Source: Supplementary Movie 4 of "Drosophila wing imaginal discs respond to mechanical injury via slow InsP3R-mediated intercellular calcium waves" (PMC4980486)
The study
The authors image calcium in Drosophila larval wing imaginal discs, both dissected and cultured (ex vivo) and inside the larva, and use gene knockdown to test which calcium-handling genes matter.

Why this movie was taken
It tests the InsP3 receptor (InsP3R), a channel that releases calcium from the endoplasmic reticulum. A dissected disc is cultured under a membrane insert, apical side down, with no wound made on purpose during filming. The wing pouch driver nubbin-Gal4 expresses both the calcium sensor GCaMP6s (grey, brighter when intracellular calcium rises) and RNAi against InsP3R (probably line NIG 1063-R1, as in the figures). Single panel, spinning-disc confocal with a 25x objective; according to the methods, z-stacks were taken every 10 s and shown as maximum intensity projections. The printed clock runs from 0 to 2390 s (about 40 min). Scale bar 100 µm.

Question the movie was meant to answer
With InsP3R knocked down, where and when does calcium change in the disc, how long do any changes last, and do they stay local or spread?

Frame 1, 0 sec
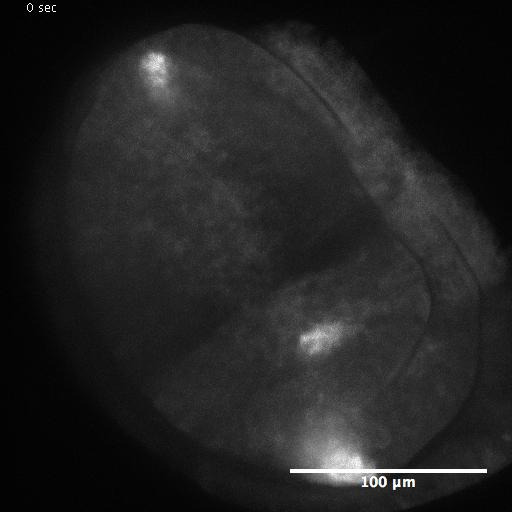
The wing pouch is a sheet of tall, tightly packed epithelial cells, folded at its margins and destined to form the wing blade. In work on such discs, a stimulus activates phospholipase C, which makes InsP3. InsP3 opens its receptor on the endoplasmic reticulum and calcium floods the cytosol, then SERCA pumps return it to the store. Gap junctions can pass InsP3 or calcium to neighbours, turning one cell's release into a spreading wave. Here the pouch cells carry both GCaMP6s and RNAi against InsP3R, so the test is whether calcium can still rise, and spread, when this release channel is depleted.

At the start, most of the pouch is at rest: GCaMP6s is dim and fairly even, including along the folds. Three groups of cells are the exception, two near the pouch periphery and one farther inside, each roughly 15–30 µm across and therefore probably many cells rather than one. Their calcium appears high, while nearby tissue stays near baseline, although the haze around the most peripheral group may be out-of-focus light. These could be brief flashes caught midway, or lasting elevation in cells damaged or compressed during dissection and mounting. Residual InsP3R or calcium entry across the plasma membrane could supply them; one frame cannot decide.

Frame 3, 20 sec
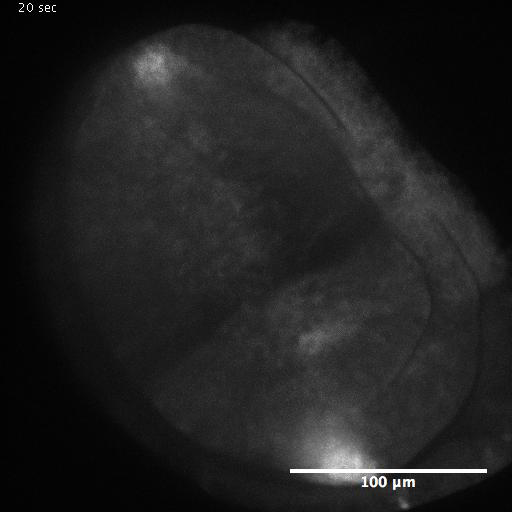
The inner group of cells is finishing a calcium transient. Its GCaMP6s signal falls at each 10 s step and is only a little above its surroundings by 20 s, so its calcium was a passing pulse rather than the lasting overload of dying cells. SERCA and plasma-membrane pumps are probably clearing the ion faster than it enters, and no front moves outward as the group dims.

One peripheral group behaves differently. Within 10 s its active area widens by roughly 10 µm, a few cell diameters, as the cells first lit on its inner side fade; by 20 s the whole group is dimmer. This suggests that a few neighbours were recruited, perhaps by InsP3 or calcium crossing gap junctions, before the signal died out. The other peripheral group stays high, with only slight dimming, so its state remains open. A cell-sized spot also brightens at the disc edge, possibly a separate cell's response.

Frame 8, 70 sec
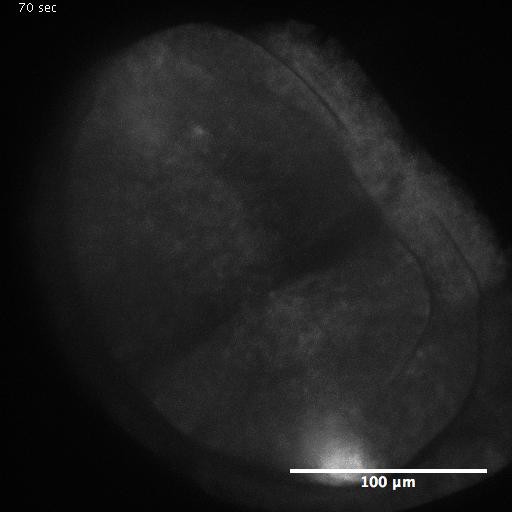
The pouch cells clear one set of calcium transients, and new ones begin elsewhere. The peripheral group that had recruited neighbours falls steadily to near baseline by about 50 s. The inner group also loses its last excess, and the spot at the disc edge disappears. These rises therefore last tens of seconds, so pumping and extrusion still work, and none crosses the pouch as a wave.

By 60–70 s, one or a few cells brighten about 30–40 µm inward from the faded peripheral group. Beside them, a faint, broad rise appears at 70 s, its blur perhaps meaning that the cells lie out of focus. The intervening tissue shows no clear moving front, so these are probably new local events, although weak spread of a messenger is possible. Residual InsP3R after incomplete knockdown could supply them.

The other peripheral group stays high throughout, outlasting the transients. Ongoing calcium entry through damaged or compressed membranes is now a better candidate there, but repeated release remains possible.

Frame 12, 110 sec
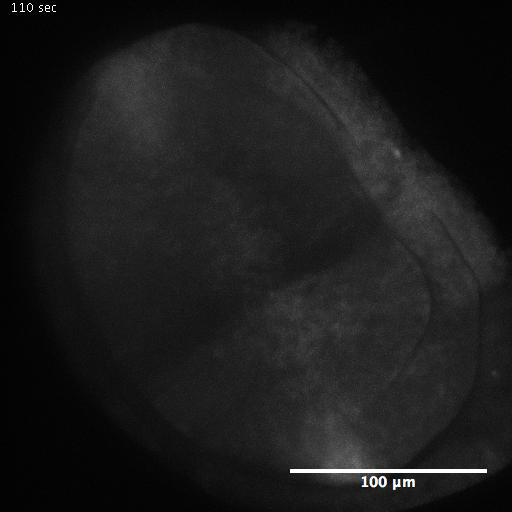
The peripheral group that had stayed high is now clearing its calcium. Its GCaMP6s signal falls over these 40 s to a modest remnant, fastest from about 90 s, and does not spread into the neighbouring pouch. This corrects my earlier leaning toward ongoing entry through damaged membranes: the cells can still pump calcium out, so this looks like a slow transient of well over a minute, perhaps prolonged by repeated release or temporary entry.

The small inner spot is gone by about 80 s, but the broad rise beside it persists. Its active area extends toward the pouch edge by roughly 20–30 µm, so limited spread between neighbours is plausible, though staggered firing of deeper, blurred cells would look similar. It stays weak and reaches no farther across the pouch.

At 110 s, a cell-sized flash appears in the folded tissue bordering the pouch, far from both groups, so it probably arose independently. Depleting InsP3R has not abolished calcium rises, perhaps because some receptor remains.

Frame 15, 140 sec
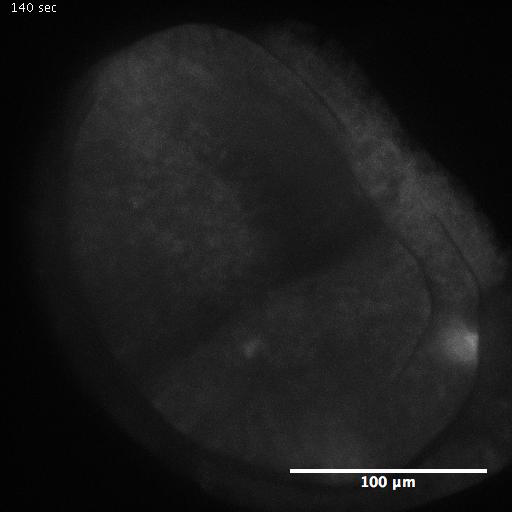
A new group of cells at the pouch margin raises its calcium abruptly: the cells are at baseline at 130 s and bright across roughly 20–25 µm by 140 s. So many cells rose together, or recruited one another faster than the 10 s sampling can resolve. The group is cut off sharply at the fold on its outer side and grades away inward, where out-of-focus light may exaggerate its reach.

Smaller responses differ in pace. An elongated, cell-sized flash inside the pouch is seen only at 120 s. The flash in the bordering fold is about half cleared by then and gone by 130 s; at 120 s another cell about 20 µm away lights briefly. A separate inner spot starts faintly at 130 s and brightens by 140 s.

The long-lived peripheral remnant drops almost to baseline and the broad rise thins out. Calcium thus appears at scattered sites without a visible wave, consistent with residual InsP3R or brief calcium entry. Faint mottling shifts between pouch halves, but focus could explain that.

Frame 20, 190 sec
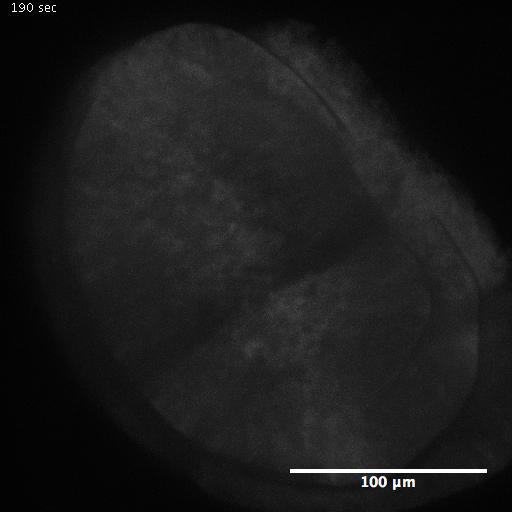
The cells at the pouch margin clear the calcium they raised so abruptly. Their GCaMP6s signal is still high at 150 s, then falls stepwise to a faint remnant by 190 s. The rise took at most 10 s and the decay about 40 s, as expected when channels open briefly and pumps then restore the resting level; no neighbouring pouch cells are visibly recruited.

About 35 µm from the persistent inner spot, a new elongated group lights at 150 s. It dims over the next 20–30 s while weak activity appears roughly 10 µm closer to the pouch edge, so a messenger may have passed a short way before fading. The inner spot declines slowly and is still slightly raised after about a minute.

Mottling strengthens gradually on both sides of the pouch's central dark band. Many cells could hold slightly raised calcium, but the bordering fold blurs at the same time, so tissue settling or refocusing could explain it equally well.

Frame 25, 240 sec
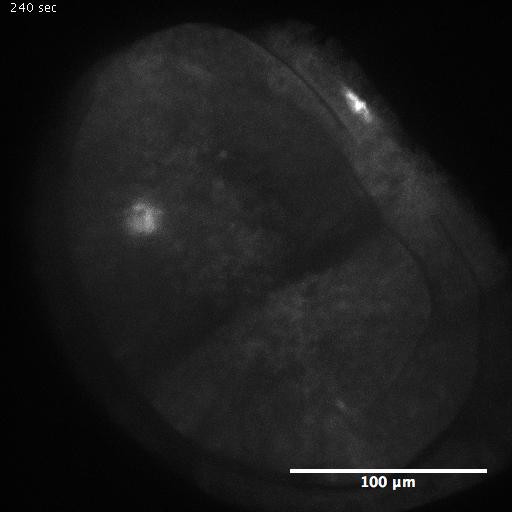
A group of cells in the pouch interior shows the clearest local spread so far. Their calcium is at rest at 210 s, high across about 12 µm at 220 s and across nearly 20 µm at 230 s, so the activity probably recruits a ring of neighbours. By 240 s the group dims, its centre included, without widening further. InsP3 or calcium passing through gap junctions could recruit those cells, with too little residual InsP3R to regenerate the signal beyond them; this is a guess without a control disc.

Elsewhere, an elongated flash at 200 s extends weakly about 10–15 µm toward the pouch edge by 210 s, while a broad, faint rise appears separately nearby. Both largely fade within 10–20 s. By 240 s, cells in the bordering fold light intensely across almost 20 µm, having been at rest 10 s earlier, and a tiny spot lights in the opposite pouch half.

The persistent inner spot clears, and the pouch mottling softens again, so calcium remains patchy rather than rising tissue-wide.

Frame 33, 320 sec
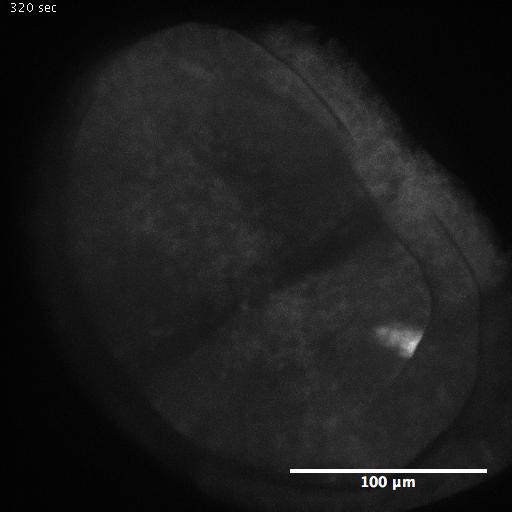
The pouch cells finish one set of calcium transients, fall almost silent, then fire at a new site. The interior group that had recruited a ring of neighbours dims within 10 s and is only a faint trace by 270 s. It does not grow again, so the recruitment stopped after that one ring. The cells in the bordering fold, still intense at 250 s, are nearly at rest by 270 s, a decay of about 30 s that fits ordinary pumping. A tiny spot flickers in the fold near 280 s.

From about 290 to 310 s no distinct transient is visible, so this activity looks sporadic, with no steady pacemaker evident. By 320 s, cells at the pouch margin, at rest 10 s before, are bright across roughly 25 by 15 µm. The group is sharply bounded at the fold and tapers inward. It may have started at the margin, or tall cells there may be seen obliquely; a single time point cannot show direction. Residual InsP3R or brief calcium entry could still supply it.

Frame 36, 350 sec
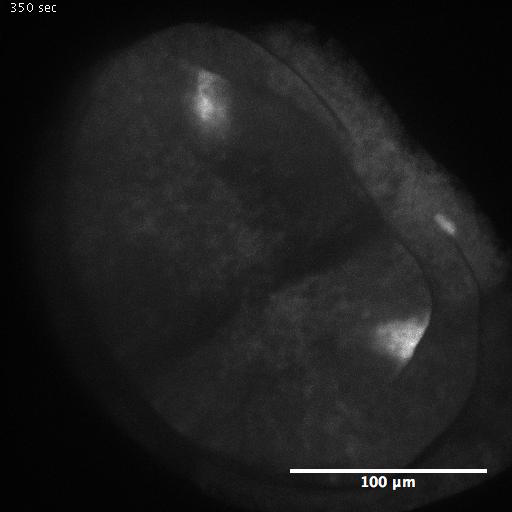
Cells at the pouch margin recruit neighbours and then stall. Between 320 and 330 s the active patch widens along the fold from about 17 to 26 µm, while its inner reach barely changes. Over the next 20 s its flanks gain only a few micrometres and its GCaMP6s signal begins to dim, so calcium is now being cleared faster than it is supplied.

In the opposite pouch half, a second group, silent at 330 s, lights along roughly 24 µm at 340 s, centred within one or two cell diameters of the elongated flash seen at 200 s. By 350 s it spans about 37 µm; nearly all the growth is at the end facing the pouch edge, which advances about 12 µm and stops sharply. That is spread of about 1.2 µm/s, compatible with InsP3 or calcium crossing gap junctions, perhaps boosted by residual InsP3R; staggered independent firing is less likely but possible. One elongated, cell-sized flash also appears in the bordering fold at 350 s.

The pouch between these sites stays near rest, so they probably fire independently. Whether the second group's growth will stall remains open.

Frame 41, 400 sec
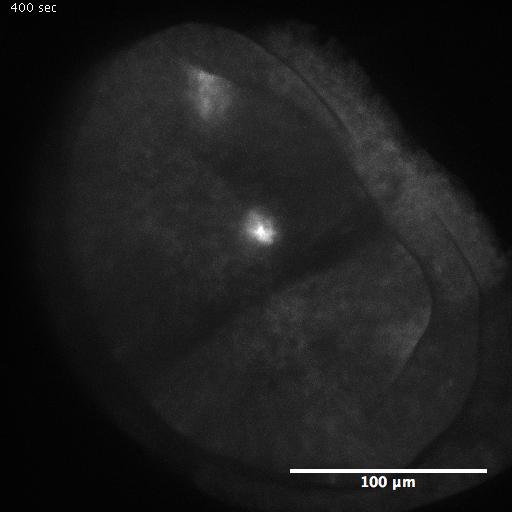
A cell in the pouch interior starts a new calcium transient that spreads to its neighbours. GCaMP6s rises in a single cell-sized spot about 6 µm across at 390 s, then is much brighter over nearly 20 µm by 400 s, strongest near the original spot. That radial order supports a messenger leaving one initiating cell, probably InsP3 or calcium through gap junctions, better than many cells firing at once, although out-of-focus light may widen the edge. The front averages roughly 0.6–0.7 µm/s.

The second group's growth has stalled. It fills out sideways until about 360–370 s, then dims slowly, its inner end first, so the cells nearest the pouch edge hold calcium longest. The margin group across the pouch clears steadily and is a faint trace by 400 s; the flash in the fold is gone by about 380 s. Even the largest responses thus stay local, perhaps because residual InsP3R cannot regenerate the signal, but that needs a control disc.

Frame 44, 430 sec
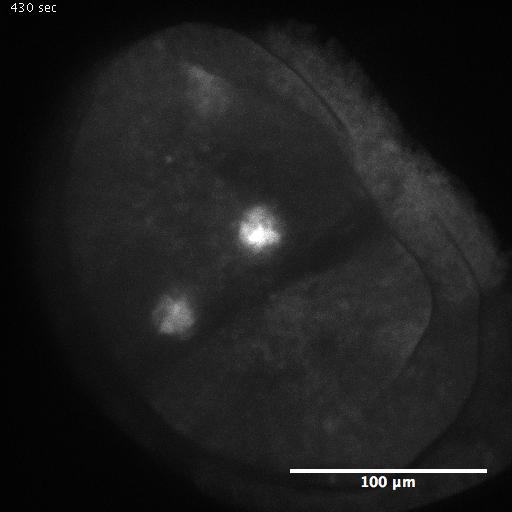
The interior group's spread decelerates and stalls, while its first-lit cells stay the most strongly active. Its active area grows from nearly 20 µm at 400 s to roughly 21 µm at 410 s and 23–25 µm by 420 s, then barely changes. GCaMP6s remains brightest around the initiating spot, with dimmer neighbours around it. Slowing with distance is what a messenger diluting through gap junctions would do if recruited cells add little of their own; residual InsP3R may be too scarce to relay it, though healthy tissue could also limit spread. The core is still high after 40 s, but it exceeds the display range, which would hide an early decline, so continued release or entry there is possible rather than shown.

About 60 µm away in the same pouch half, a second group is silent at 410 s, lights across about 13–17 µm at 420 s, then brightens and widens to roughly 20 µm. The tissue between shows no travelling front, so independent initiation is likelier. The older group near the pouch edge keeps clearing its calcium, its narrow outer end holding on longest.

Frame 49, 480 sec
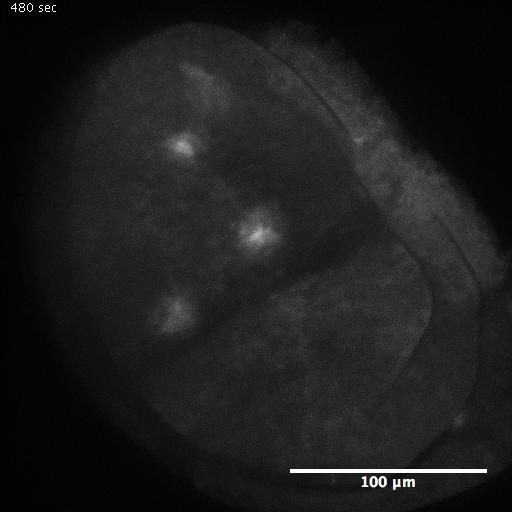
The two interior groups have stopped recruiting neighbours and are clearing their calcium in place. Both stall at a similar width, roughly 20–25 µm, then dim without their edges advancing. In the older group the initiating cells and their neighbours fall nearly in proportion: cells about 10 µm out carry roughly a quarter of the core's GCaMP6s excess at both 460 and 480 s. The source therefore looks brighter mainly because it loaded more, and nothing here shows release or entry outlasting that in the recruited cells. The similar reach hints that dilution and breakdown of a messenger, more than local barriers, set the range; this is a guess.

A third group in the same pouch half is at rest at 460 s and bright across about 12 µm at 470 s. It hardly widens and is already dimming by 480 s. A tiny spot about 10 µm away had faded some 20 s earlier, so a link is possible but unproven. The group near the pouch edge still holds a faint excess after 140 s, so transient durations vary widely.

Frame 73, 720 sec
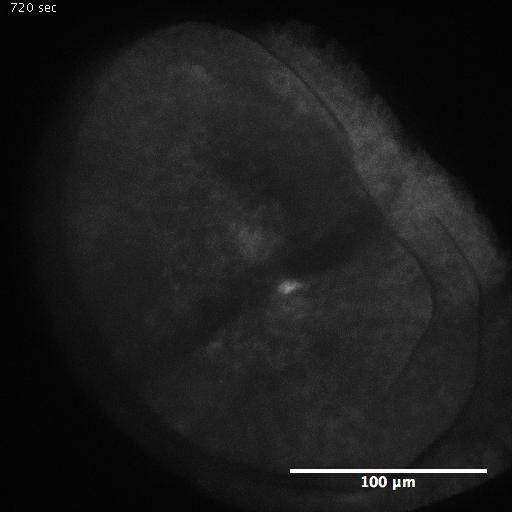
The oldest interior group clears its calcium very slowly, while the other two fall to under a fifth of their peak rise by 520 s. Its GCaMP6s signal sinks over minutes without its edges advancing, leaving a faint excess at 720 s, about 330 s after onset. The core stops standing out by about 660 s, when initiating and recruited cells share a low rise. Weak continuing entry or release could balance pumping there, or extrusion may be slow at low calcium. From 590 to 620 s a cell-sized flash lights about 15 µm from its centre and fades without rekindling the group.

Activity elsewhere becomes sparser but does not stop. A diffuse rise appears near the pouch edge at 600 s and thins out by about 640 s, and a tiny spot flickers in the bordering fold near 570 s. One cell in the opposite pouch half fires abruptly at 650 s and takes about 60 s to clear. Cells at the disc edge respond at 660–680 s, and at 700 s a small group fires close to where the long-lived peripheral group had been at the start, then falls by 710 s. At 720 s a brighter, elongated flash lights beside the central dark band, roughly 50 µm from the 650 s cell. No signal crosses the tissue between these sites, so independent firing is likelier than a wave. Residual InsP3R or calcium entry could supply them.

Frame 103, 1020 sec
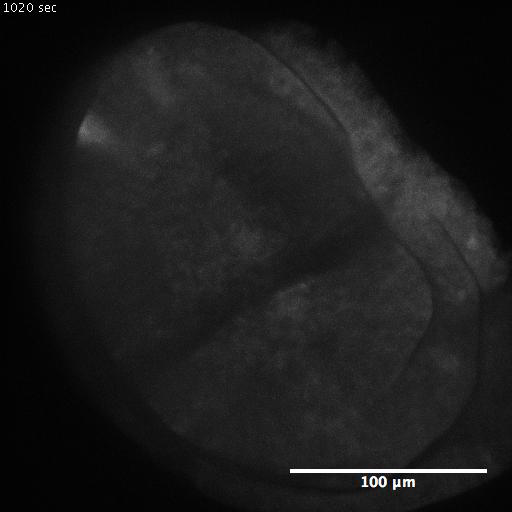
Small groups of pouch and fold cells keep firing at separate sites, and one margin group begins a sustained response. The elongated flash clears gradually, reaching rest by about 900 s, roughly 180 s after onset, without recruiting the surrounding pouch. A diffuse rise appears near the pouch edge at 790 s and fades over about 30 s. One pouch cell or small cluster fires at 820 s and stays high for about 30 s; another lights at 830 s some 37 µm away and is nearly gone by 850 s. At 920 s two flashes start in the bordering folds, and the larger grows to about 22 µm across by 930 s before most of its calcium is cleared within 50 s.

At 980 s cells at the opposite pouch margin, at rest 10 s earlier, rise steeply with a weak inward tail, and they are still bright at 1020 s. A faint streak 40 µm away follows at 990–1000 s and a small spot 30 µm inward at 1010 s. This staggered order could reflect a messenger reaching susceptible cells, but the tissue towards the streak shows no rise, so separate firing is equally plausible.

The oldest interior group's excess has now faded to the level of nearby pouch, about 600 s after onset. Those cells showed no excess before they fired, so this was a slow calcium tail rather than a fixed local baseline, perhaps weak entry or release that pumps were slow to overcome.

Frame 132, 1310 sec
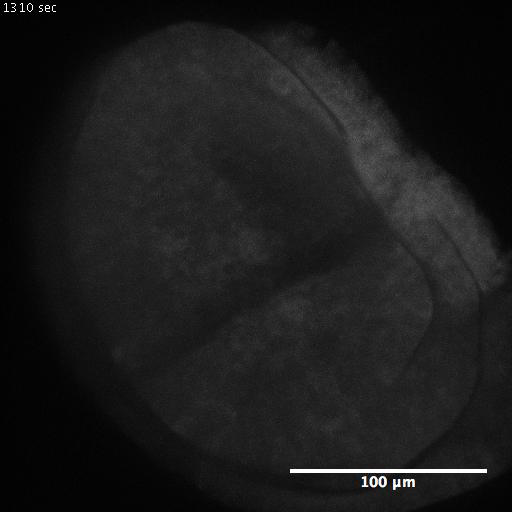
Pouch cells clear the margin transient, fire at a new interior site, then fall nearly silent. The margin group stays high to about 1050 s, some 70 s in all, then dims and is almost at rest by 1120 s. The inward spot is gone by 1040 s, while the streak keeps a faint excess to about 1110 s; neither sends activity further. Small separate responses appear at 1040 s just outside the pouch, at 1060 s in the bordering fold and at 1070 s at another margin site.

At 1120 s GCaMP6s rises in one or a few interior cells across about 9 µm, and by 1130 s the active area is about 14 µm; it never widens further and narrows from 1150 s. Modest recruitment through gap junctions is likely, though a brighter source also scatters more light. At 1150–1180 s a tiny spot fires nearly 50 µm away, within the site of the oldest interior group, with no visible link. A second, blurred patch lights about 23 µm beside the new group at 1190 s, as that group fades, and is gone in 20 s.

The interior group is only a faint patch by 1210 s, which thins slowly to 1310 s. Like the oldest group, it returns most of its calcium quickly and the last part over minutes. Residual InsP3R or calcium entry could supply these rare, local events.

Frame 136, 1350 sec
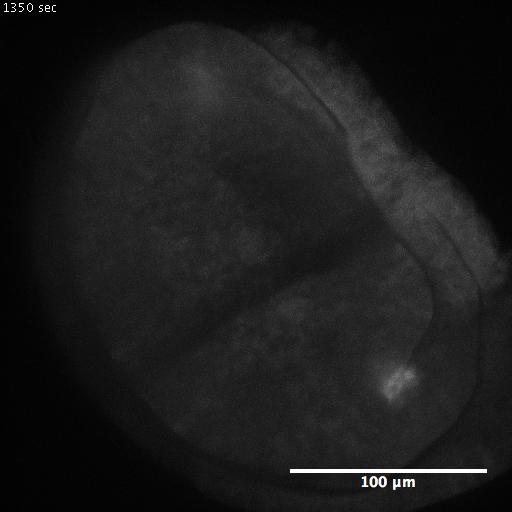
Cells at the pouch margin, at the end of the bordering fold, fire abruptly, recruit few neighbours and begin clearing their calcium within 30 s. They are at rest at 1310 s and bright across roughly 17 by 10 µm by 1320 s. The active area gains only a few micrometres by 1330 s, then holds its outline while GCaMP6s dims slightly by 1340 s and clearly by 1350 s. A fast rise that dims in place fits a brief burst of release or entry that pumps then outpace. Any messenger crossing gap junctions seems to fade after a few cells, though the inward haze may be tall cells seen obliquely or out of focus.

At 1350 s a faint, diffuse rise about 15–20 µm across appears in the opposite pouch half, some 180 µm away. The tissue between stays at rest, so it probably began independently, perhaps in deeper cells. Calcium can still rise steeply here, but spread remains short; residual InsP3R is one possible source.

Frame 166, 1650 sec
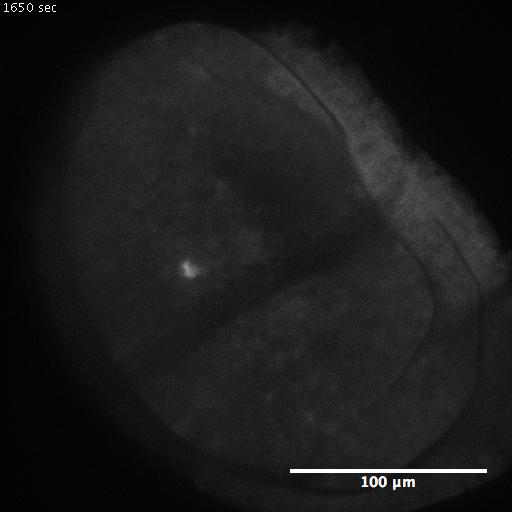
The pouch cells finish clearing their calcium, stay nearly silent for minutes, then one or a few interior cells fire. The margin group is only a faint remnant at 1400 s and within a few per cent of its peak by 1450 s, with no later spread. The diffuse rise in the opposite pouch half thins out over the same period.

From 1430 to 1610 s, only weak, cell-sized responses appear. A cell in the bordering fold is active from about 1510 to 1560 s, and one at the margin flashes at 1600 s, about 15 µm from where the margin group fired. Those margin cells may be prone to fire, but one small spot is weak evidence.

At 1630 s, GCaMP6s rises within 10 s across about 10 µm in the interior. It is still high at 1650 s, with sharp edges, resting tissue around it and an active area no wider than at onset, so these cells have recruited no visible neighbours in 20 s. The site coincides with the cell or small cluster that fired at 820 s, to within about a cell's width, so a locally sensitive or stressed cell may have fired twice. Residual InsP3R or calcium entry could trigger such isolated events; without a relay, the messenger may stay in the source.

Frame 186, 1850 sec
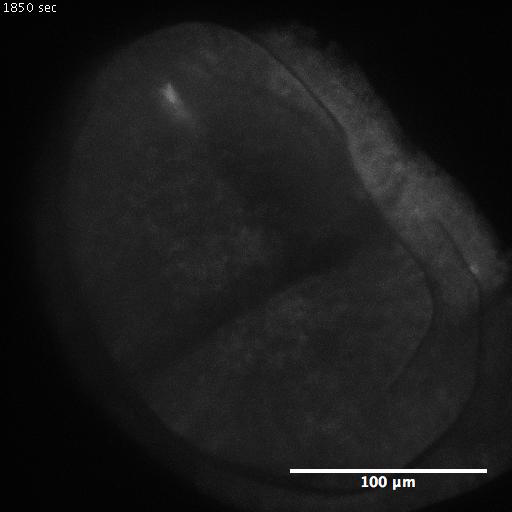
The interior cells that fired at 1630 s clear their calcium without recruiting neighbours. Their GCaMP6s signal stays high to 1660 s, falls to about a quarter of its rise by 1680 s and is close to rest by 1720 s; at no 10 s step does the active area widen. A single source thus held high calcium for 30 s or more and still did not set off the cells beside it. A cell in the bordering fold fires at 1670 s and clears by about 1710 s, at the place where one had been active from 1510 s.

The pouch then stays nearly silent until 1840 s, with only a tiny spot beside the dark band at 1730–1750 s and its faint central mottling holding steady. By 1850 s, cells about 90 µm from the interior site are active: a core about 14 µm long carries a weaker tail inward, roughly 25 µm in all. The tail could be neighbours receiving InsP3 or calcium through gap junctions, or tall cells seen obliquely. Another tiny spot lights in the fold.

These sites look independent, so calcium remains sporadic and local; residual InsP3R or calcium entry could supply it.

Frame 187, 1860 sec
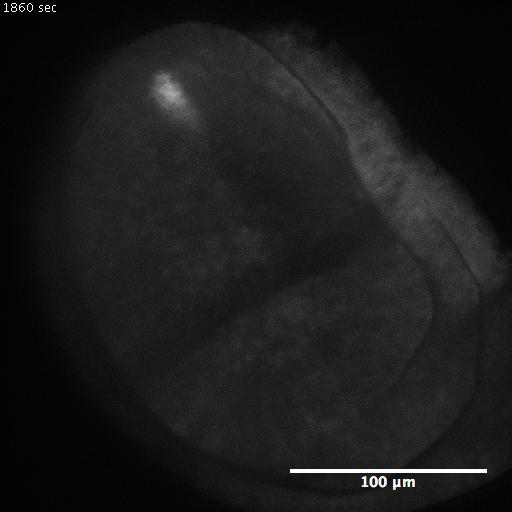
The cells that began firing at 1850 s recruit neighbours and load more calcium, so this transient is still rising. Within 10 s GCaMP6s becomes much brighter, and the strongly active area doubles in width from roughly 6–7 to 13–14 µm. Its outer end also advances about 6–7 µm toward the pouch edge, or around 0.6 µm/s, close to the earlier interior group's front. That pace fits InsP3 or calcium passing through gap junctions over one or a few cell diameters, although a brighter source scatters more light and exaggerates the widening.

The inward tail brightens but reaches only slightly farther. This weakens my suggestion that the tail marks neighbours receiving a messenger, and favours tall cells seen obliquely in the projection.

The fold spot has lost more than half of its rise and the rest of the pouch stays at rest, so recruitment remains local. Residual InsP3R could supply the rise; whether the group will stall is still open.

